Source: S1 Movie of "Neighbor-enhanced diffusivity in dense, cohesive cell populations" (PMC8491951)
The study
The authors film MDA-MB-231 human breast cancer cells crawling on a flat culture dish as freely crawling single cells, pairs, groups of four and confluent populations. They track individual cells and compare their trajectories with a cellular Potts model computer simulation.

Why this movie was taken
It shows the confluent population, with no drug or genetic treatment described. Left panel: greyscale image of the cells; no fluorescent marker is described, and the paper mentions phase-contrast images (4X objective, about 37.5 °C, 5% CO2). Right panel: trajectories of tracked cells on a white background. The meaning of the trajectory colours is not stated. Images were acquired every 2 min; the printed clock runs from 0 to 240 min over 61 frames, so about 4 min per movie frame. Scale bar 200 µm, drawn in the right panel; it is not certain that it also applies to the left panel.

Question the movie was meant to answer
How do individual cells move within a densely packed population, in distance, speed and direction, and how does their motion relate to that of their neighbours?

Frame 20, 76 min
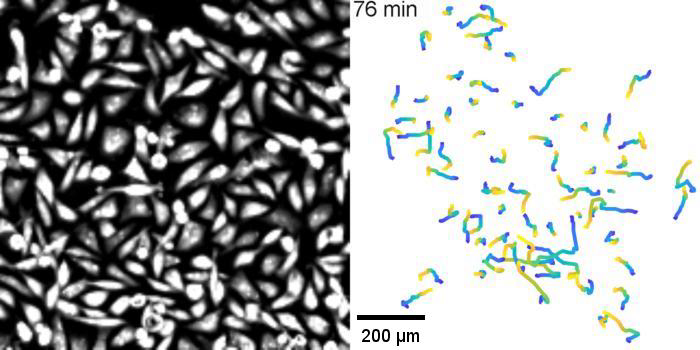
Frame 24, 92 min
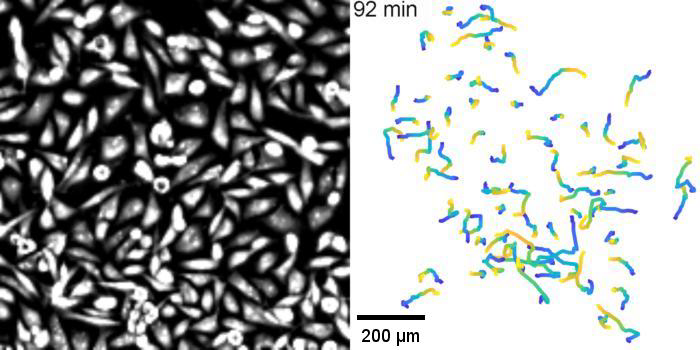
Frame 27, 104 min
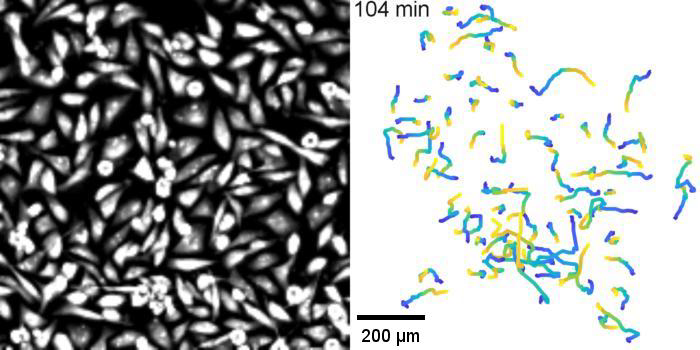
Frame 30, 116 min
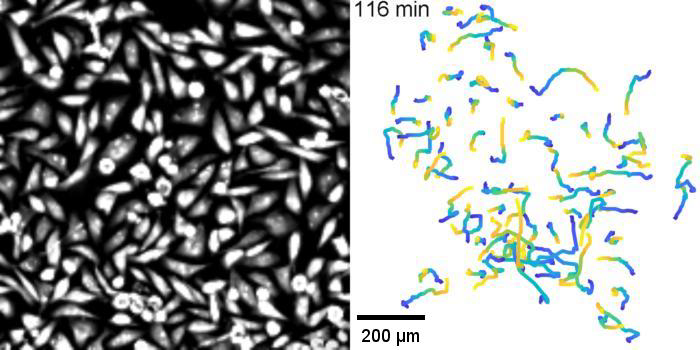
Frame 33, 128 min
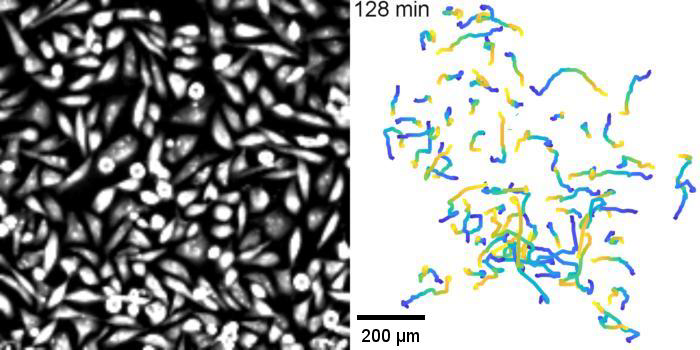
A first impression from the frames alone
Two presumed daughters stay round beside a spread neighbour for most of the 100 min after dividing. A sphere beside the broad cell stays round for about an hour and becomes two-lobed by 136 min (note 11). In the sampled frames compact round bodies remain there at 144, 160, 172, 184, 196, 208 and 224 min, with some elongation only at 232-240 min. Daughters of adherent cells usually start respreading within tens of minutes. These may be perched on the neighbour or held by it, without access to the dish, or they may be damaged after a long mitosis. The alternative is that different loose cells occupy the same spot over time, because a contracted spindle joined the pair.

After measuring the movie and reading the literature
One sister pair stays round after dividing
In a crowded dish, one breast cancer cell rounded up, divided, and its two daughters appear to stay as compact touching balls for most of the remaining 104 minutes; why is untested, and only one other pair in the movie was clearly still two compact balls about 50 minutes after dividing.

Two tests that matter could not be run: following the pair in the original 2-min images, and looking in depth. What follows rests on one pair in one movie at 4-min steps.

The first reader's main worry was that different loose cells occupied the same spot. Viewing every frame makes this unlikely. A spindle-shaped cell contracts at 68 min, becomes a sphere and splits at 136 min. Two lobes can then be followed to 240 min, 12-14 px apart where measured, while their axis turns from near-horizontal to past vertical. In the 9 of 27 frames where both could be isolated they are small and near-circular (86-149 px, aspect ratio 0.72-0.97), against a median of 0.51 for bright components. Weak points are a fusion with an arriving cell at 140-152 min, blending with the neighbour at 180-192 min, a 10 px step at 200-204 min, and three bodies close together at the end. The reported late elongation is mainly that third body; both daughters are still compact at 240 min.

The cause is untested. One daughter overlaps the flat speckled neighbour at about 180-228 min, as if lying on it, but it might only abut it. The sister was just as compact while touching mainly its twin and the spindle cell, so that neighbour does not readily explain both.

Is the pair unusual? Of eight other divisions, six began early enough for 50 min of follow-up. One pair was clearly still two compact lobes at about 52 min; one was mostly so; one had begun to elongate by about 60 min; one was ambiguous; two were lost. So a long round phase is not unique here, but I cannot call it common, and none was securely round for 104 min. The mother looked round longest by eye (64-68 min against about 36-48), but the automatic measure does not confirm this (36 min, cut short by contact, against 16-48). Damage after slow mitosis stays possible, though no blebbing or break-up is seen.

Other experimental movies, sampled, offered no division to compare. The source paper mentions division as the origin of doublets and as something excluded from quadruplets; Fig 1 concerns trajectories and shapes; S2 Fig could not be seen. Weaker matrix and stronger cell-cell adhesion around mitosis is published. Verdict: a real observation of one pair, most likely slow respreading, with ordinary variation slightly favoured and the alternatives open.

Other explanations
1. PERCHED ON / HELD BY THE NEIGHBOUR. For: at f46-58 the upper daughter overlaps the neighbour's footprint as a bright ball or ring. Against: the sister is compact without that overlap, and the upper daughter leaves at f59-61. Overlying versus abutting is untested. As cause of both staying round, about 20%.

2. DAMAGED AFTER A LONG MITOSIS. For: by eye the mother was contracted or round 64-68 min, the longest of 8 mothers; the others by eye were about 36-48 min. Against: the automatic measure does not show it (target 36 min, cut short by a touching neighbour; others 16-48 min, longest F at 48), and F, after 48 min, also stays compact. No blebbing or fragmentation seen through f61. About 20%.

3. DIFFERENT CELLS SUCCEEDING ONE ANOTHER, even partly. For: the fusion at f36-39, the 10 px step at f51-52, the crowding at f60-61. Against: paired lobes with stable spacing in consecutive frames. About 8%.

4. CLOCK OR DISPLAY ARTEFACT. Frame differences are even, 21.1-25.9; saturated fraction steady, 0.048-0.063. About 2%. Contrast clipping does mean that thick and round cannot be told apart.

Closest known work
NEAREST: PMC10104879 (opened at passages). Mitotic cells reduce matrix adhesion strengthening and increase adhesion to neighbours; vinculin contributes also between the two daughters before spreading. Same: weak dish adhesion with cell-cell contact around division. Differs: force spectroscopy in cells such as HeLa. What is left as new is only one MDA-MB-231 pair's long compact phase beside neighbours, cause unknown.

PMC7614879 (opened at passages): MCF10A daughters respread from anaphase; Ras(V12) raises respread area within 10 min. Differs: faster, another cell type, no long round phase in the passages read.

PMC4696517 (abstract opening only): confined MDCK cells escape to divide and daughters return. Differs: micropillars, epithelium.

PMC8491951 (source, opened): sisters stay together and doublets rotate. This pair's axis turns from 13 to about 108 degrees in 96 min, compatible with a rotating doublet; n = 1.

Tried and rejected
Laplacian-peak tracking: peaks lost or jumped, low percentile scores even for lobes plainly round by eye. Fixed-threshold watershed: merged frames not used for shape, script stopped at f60; rerun for f58-61 and controls in a check. Automatic sphere duration: shortened by touching neighbours, so it neither supports nor refutes a longest mitosis. My earlier claim that a round hour is common was dropped after the recount. Panels are offset about 10 px, so the right panel was not used for identity. Literature searches gave no respreading time for dense MDA-MB-231; weak evidence of absence.

